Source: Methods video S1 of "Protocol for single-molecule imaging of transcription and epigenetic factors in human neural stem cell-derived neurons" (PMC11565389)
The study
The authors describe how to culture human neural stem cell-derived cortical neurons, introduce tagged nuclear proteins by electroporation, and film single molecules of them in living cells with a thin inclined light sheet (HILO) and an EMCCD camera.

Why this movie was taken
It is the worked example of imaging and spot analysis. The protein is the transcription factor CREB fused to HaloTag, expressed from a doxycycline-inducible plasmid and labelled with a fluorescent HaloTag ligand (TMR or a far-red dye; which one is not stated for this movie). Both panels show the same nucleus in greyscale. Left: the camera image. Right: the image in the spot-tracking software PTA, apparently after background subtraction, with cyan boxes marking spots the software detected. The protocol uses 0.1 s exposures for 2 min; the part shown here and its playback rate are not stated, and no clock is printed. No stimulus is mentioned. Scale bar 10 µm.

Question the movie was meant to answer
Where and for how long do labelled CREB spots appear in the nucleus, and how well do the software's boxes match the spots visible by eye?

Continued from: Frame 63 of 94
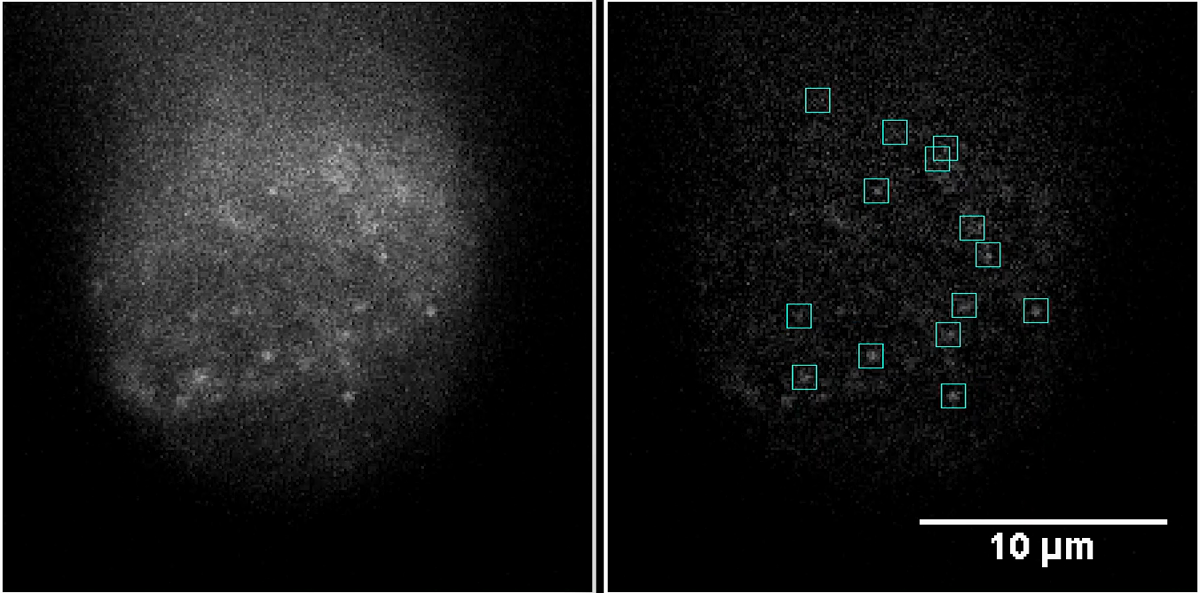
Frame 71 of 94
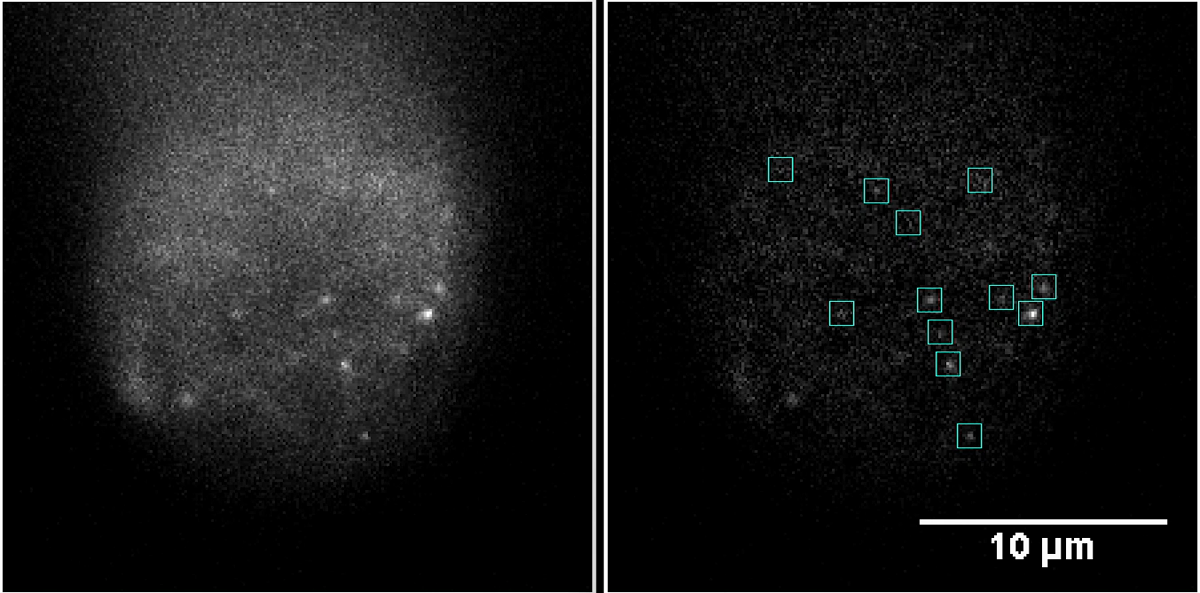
CREB now holds more than one persistent site along the right nuclear edge, where earlier visits lasted a frame or two. One spot there stays in place from 63 to 70. A companion about 1 µm above it is clear from 67 and remains at 71. The lower spot brightens at 70 and 71, shifting slightly while its companion holds still. A second CREB binding nearby could do both, though local motion or focus could contribute.

The upper spot persists throughout, strongest around 65 to 69 and weak by 71. Left of the nuclear centre, dim CREB signal persists at the new position, about 0.35 µm from the old one, and is boxed at 67, 68 and 71. The older position stays empty, so one CREB may have hopped, or it left and another bound close by. The lower-left spot also shifts, by about 0.3 µm between 65 and 67, back to within 0.1 µm of the position it held up to 46.

The creeping CREB settles over 64 to 66, consistent with locally constrained chromatin motion, then fades. Just above it, another holds from 64 to 71, unboxed at 65 and 70. A bright spot inward of the lower-left site at 64 has become a diffuse patch by 66, probably a briefer stay.

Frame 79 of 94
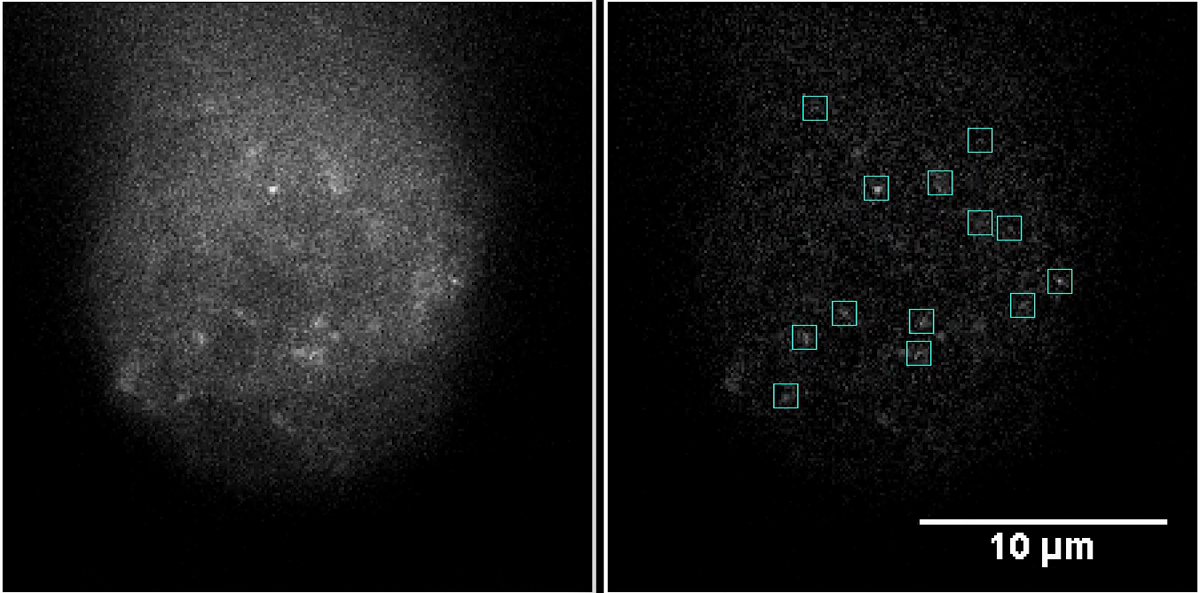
CREB remains at three long-occupied sites while a set of right-side stays ends. Left of the nuclear centre a dim spot keeps the displaced position it took at 63, with signal in every frame through 79, so this is probably a second long stay close to the first position. The upper spot also holds position, bright from 72 to 76, weak at 78 and strong again at 79, without relocating. The lower-left spot stays put too, unboxed at 71 and 78 although signal remains.

The right-edge pair and the CREB spot below centre end one after another: the upper member of the pair is gone by 73, the spot below centre by 74, and the lower member is faint at 74 and gone by 75. The upper spot stays sharp and the losses are staggered, so defocus or tilt is unlikely; separate releases or bleaching fit better. Haze and brief points follow at that edge, probably a shifting mobile pool.

A bright CREB about 1 µm from the central-left site appears at 75 and is gone by 76. A broad spot in the upper right from 75 to 78 is boxed only at 77 and goes unboxed at its brightest, 76; it may be defocused or several molecules.

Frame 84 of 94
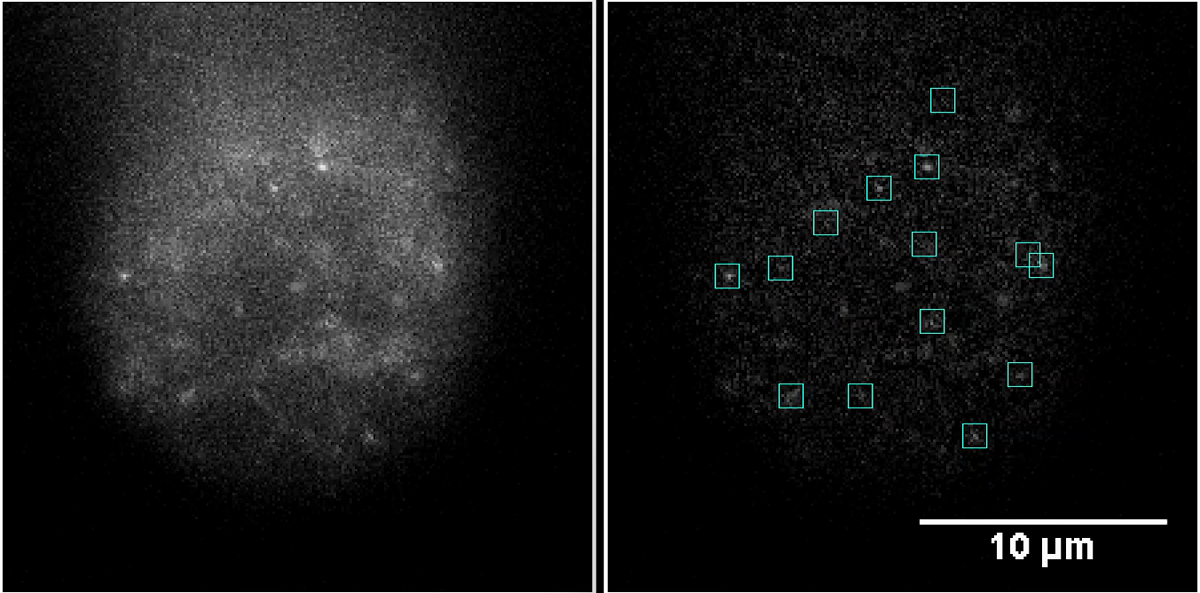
CREB stays at its three long-occupied sites while new visits shift elsewhere. The spot left of the nuclear centre, the upper spot and the lower-left spot keep their places to within a few tenths of a micrometre through frame 84. Each loses its box at least once, the upper one at 80 and 83, while faint signal remains, so dimming rather than release probably ends many tracked stays.

Other visits are short. A bright right-side CREB at 80 has nearly faded by 81, and one left of centre holds for 82 and 83 only. A spot at the left edge appears at 83 and strengthens at 84, when a bright CREB also appears about 2 µm from the upper spot; both are probably fresh captures.

In the lower half, bright points at 80 and 81 give way to an elongated patch, unboxed at 82 but split into several boxes at 83. This supports several CREB molecules sharing a region, though mobile or defocused molecules could contribute, and its box count does not measure binding.

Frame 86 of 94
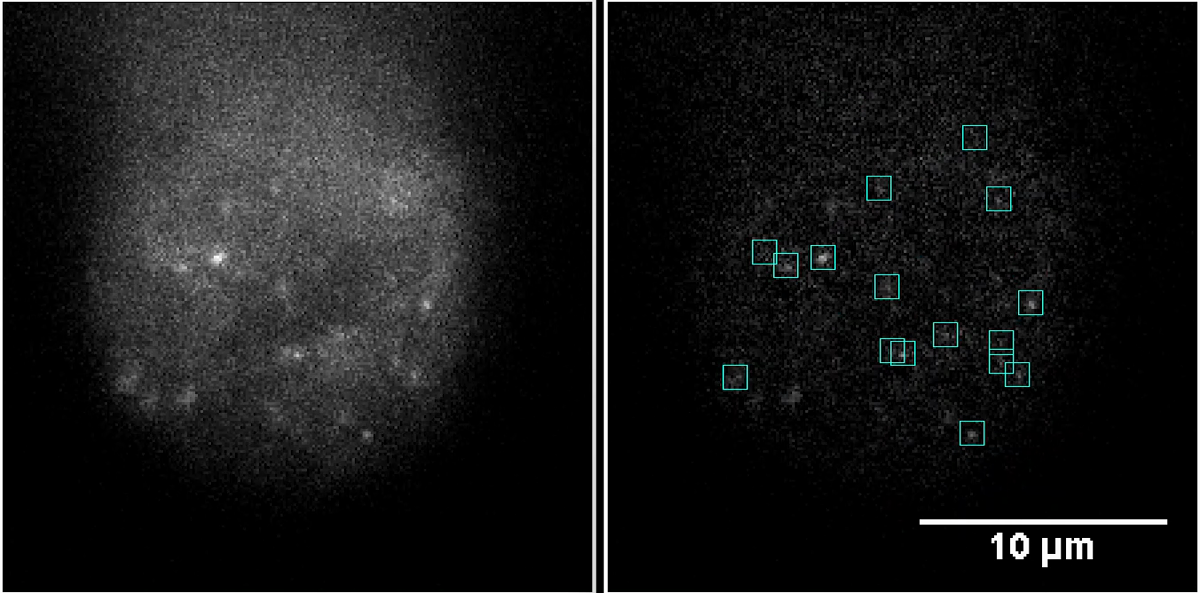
CREB keeps its hold at several chromatin sites but may have left the one left of the nuclear centre. Dim signal there, present in every frame up to 84, is absent at 85 and 86; two frames are too few to separate release from bleaching or a dark dye. The upper and lower-left spots stay in place, as do two spots near the lower-right and bottom edges, the bottom one back at the position used in frames 4 to 19 and 33 to 35. PTA drops the upper one at 85, the lower-right one at 85 and the lower-left one at 86 although signal remains at each, so these gaps do not establish release.

The bright CREB near the upper spot is gone at 85, making it a one-frame visit. At the left edge, the spot that strengthened at 84 leaves a weak, unboxed streak at 85 and is gone by 86, so its capture was short. A new right-edge spot holds through 85 and 86, and a very bright CREB appears at 86 left of centre.

A dim spot near the nuclear centre shifts about 0.5 µm over the three frames while others stay still, probably local motion or successive molecules. In the lower half, bright points emerge within the patch at 86, and the upper-right glow returns; both still fit local CREB crowding or focus changes.

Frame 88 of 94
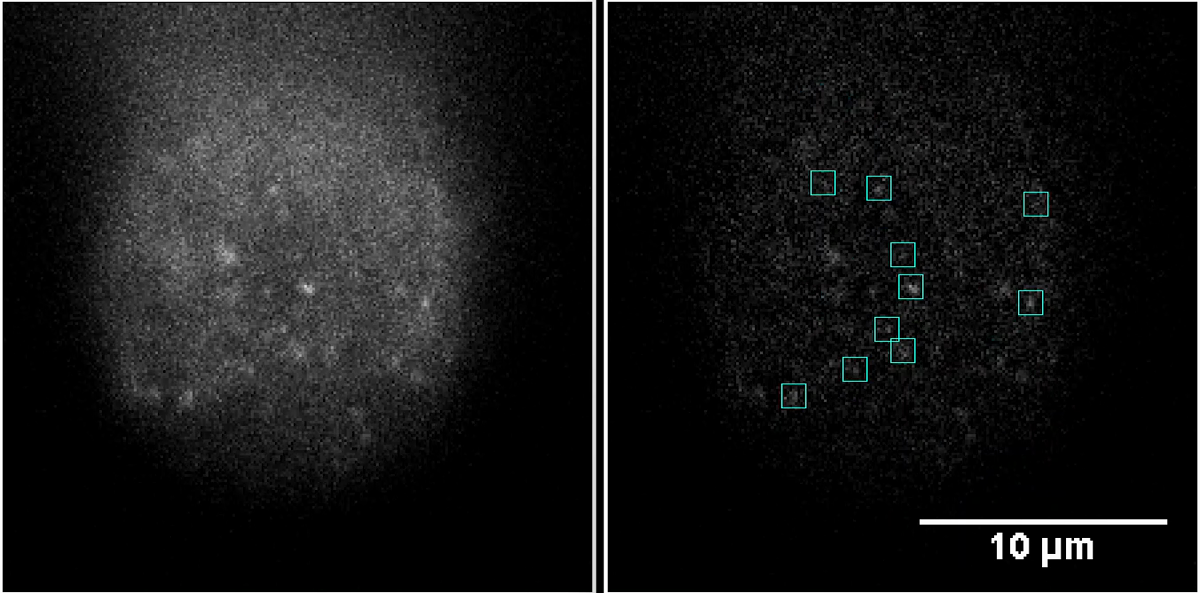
CREB rearranges most near the nuclear centre while several stays continue around it. The very bright spot that appeared at 86 left of centre becomes a broader, dimmer smear about 0.7 µm away at 87, then partly shifts back at 88. It is unboxed in both, although signal remains. Loosely held CREB moving during the exposure would fit, as would defocus or a second molecule nearby.

At the centre, CREB occupies two points about 1.2 µm apart at 87; by 88 the left one is faint and the right one bright. The left point continues the shift of frames 84 to 86 in the same direction, by about 0.4 µm at 87 and further at 88, which fits one locally moving molecule that then fades. The right point is a separate arrival.

The upper, right-edge and one lower-half spot hold position to 88, and the lower-left spot regains its box. A spot beside the right-edge one appears at 87, when it is boxed, and is still visible at 88 without a box. The bottom spot fades by 88, and the place left of centre that emptied at 85 stays empty. The upper-right glow and lower patch have largely dispersed, favouring a shifting mobile pool or focus changes over stable clusters.

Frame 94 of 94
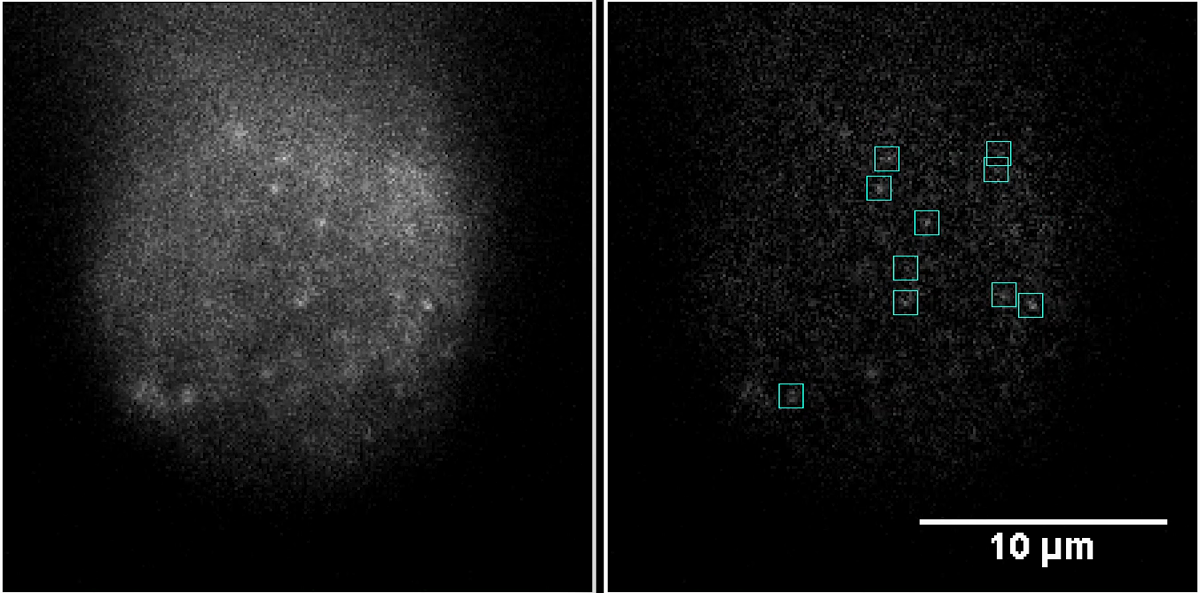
CREB ends the movie with a few steadily occupied chromatin sites amid many short visits, but the site left of the nuclear centre stays empty to the end. No spot has returned there since 84, so release or bleaching is now more likely than a short blink. The upper spot keeps its place, boxed in all seven frames. The right-edge spot loses clear signal at 89, then returns to its position at 90 and stays through 94 beside a companion about 1 µm away; blinking, refocusing or recapture could explain the gap. The lower-left spot also persists, though PTA drops it at 90, 92 and 93 despite clear signal, and a neighbour about 1.2 µm away is distinct at 92 and 93.

The smear left of centre is gone by 89, so that CREB was probably only loosely held. A bright bottom spot at 90 is gone by 91, and one in the upper half appears only at 94. Broad lower-half patches at 90 to 92 go unboxed and then disperse, while the upper-right glow returns, again suggesting mobile or defocused CREB. Lasting positions therefore support long occupancy, but box lifetimes would underestimate some stays, and they cannot show whether one molecule or several held each site.

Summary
CREB samples chromatin by diffusion and is intermittently held there. In Neuro2a nuclei filmed at 10 frames/s, about 90% of TMR-CREB spots vanish within 1 s, and a slower fraction, probably on CRE sites, dissociates at about 0.35 per second [PMC4454023]. In this neuron, unresolved CREB glows throughout the nucleus, probably mixing mobile and out-of-focus molecules, while a few molecules or small groups appear as points. The mean glow stays within about 3%, so the pool does not visibly bleach.

A site left of the nuclear centre kept one position from frame 1 to 62. A brighter CREB joined it 0.4 µm away over 33–43 and left while the first stayed. At 63 the signal moved about 0.35 µm, lasted to 84 and did not return. The upper site was held over 1–35, showed no steady spot over 36–55, and was held again over 56–94. The lower-left site was held over 3–46, faded, and was reoccupied from 54. A bottom-edge site recurred through much of the movie.

If each movie frame is one 0.1 s exposure, which is not stated, the movie covers about 9 s. CREB shows no sustained overall rise or loss of binding, as expected without a stated stimulus.

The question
The movie answers this partly. It shows where clearly: spots appear across the nucleus, with recurrent positions left of centre, in the upper half, at lower left, at the bottom and along the right edge. Counting spots by intensity and position, about two-thirds of appearances last one frame and nearly nine in ten last three or fewer, while about ten last more than ten frames. None lasts that long when positions are scrambled between frames. Durations cannot be given in seconds or assigned to single molecules.

Boxes match bright, compact spots well: only about 5% of the brightest spots lack one. They match poorly elsewhere: roughly a quarter of boxes enclose near-noise signal, two points share one box (34–41), and visible spots are missed (30, 42, 92–93). Box lifetimes therefore do not equal residence times.

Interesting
1. CREB returns to the same places after gaps, at the upper, lower-left and bottom sites. In Neuro2a cells, long-lived CREB spots recur at about three such hot points per optical section, proposed to be active CRE loci [PMC4454023]. Recapture would fit here, though blinking and refocusing also could. Confidence is moderate to high for recurrence, low for cause. Test with the DNA-binding mutant R301L, sparse two-colour labelling and a marked CRE-containing locus.

2. Long-held CREB sometimes shifts by about 0.3 µm while other sites stay still: left of centre at 63, and at lower left by 54 and again at 67. Another spot crept about 0.8 µm over 60–63, then settled. The upper site drifted slowly by about 0.35 µm over the movie while the bottom site moved less than 0.1 µm. This could be neighbouring binding positions or locally mobile chromatin. Confidence is moderate for the shifts, low for cause, since successive molecules mimic motion. Test by co-tracking labelled histone H2B or a tagged locus with faster exposures.

3. The CREB glow is uneven, with patches that recur at upper right (45, 57–59, 86) and in the lower half (46, 82–83, 90), and a darker area near the centre (34, 79). Patches could be transient local enrichment, and the dark area a nucleolus. Confidence is low, as focus could contribute. Test with CBP and nucleolar markers, plus an inert HaloTag-NLS control.

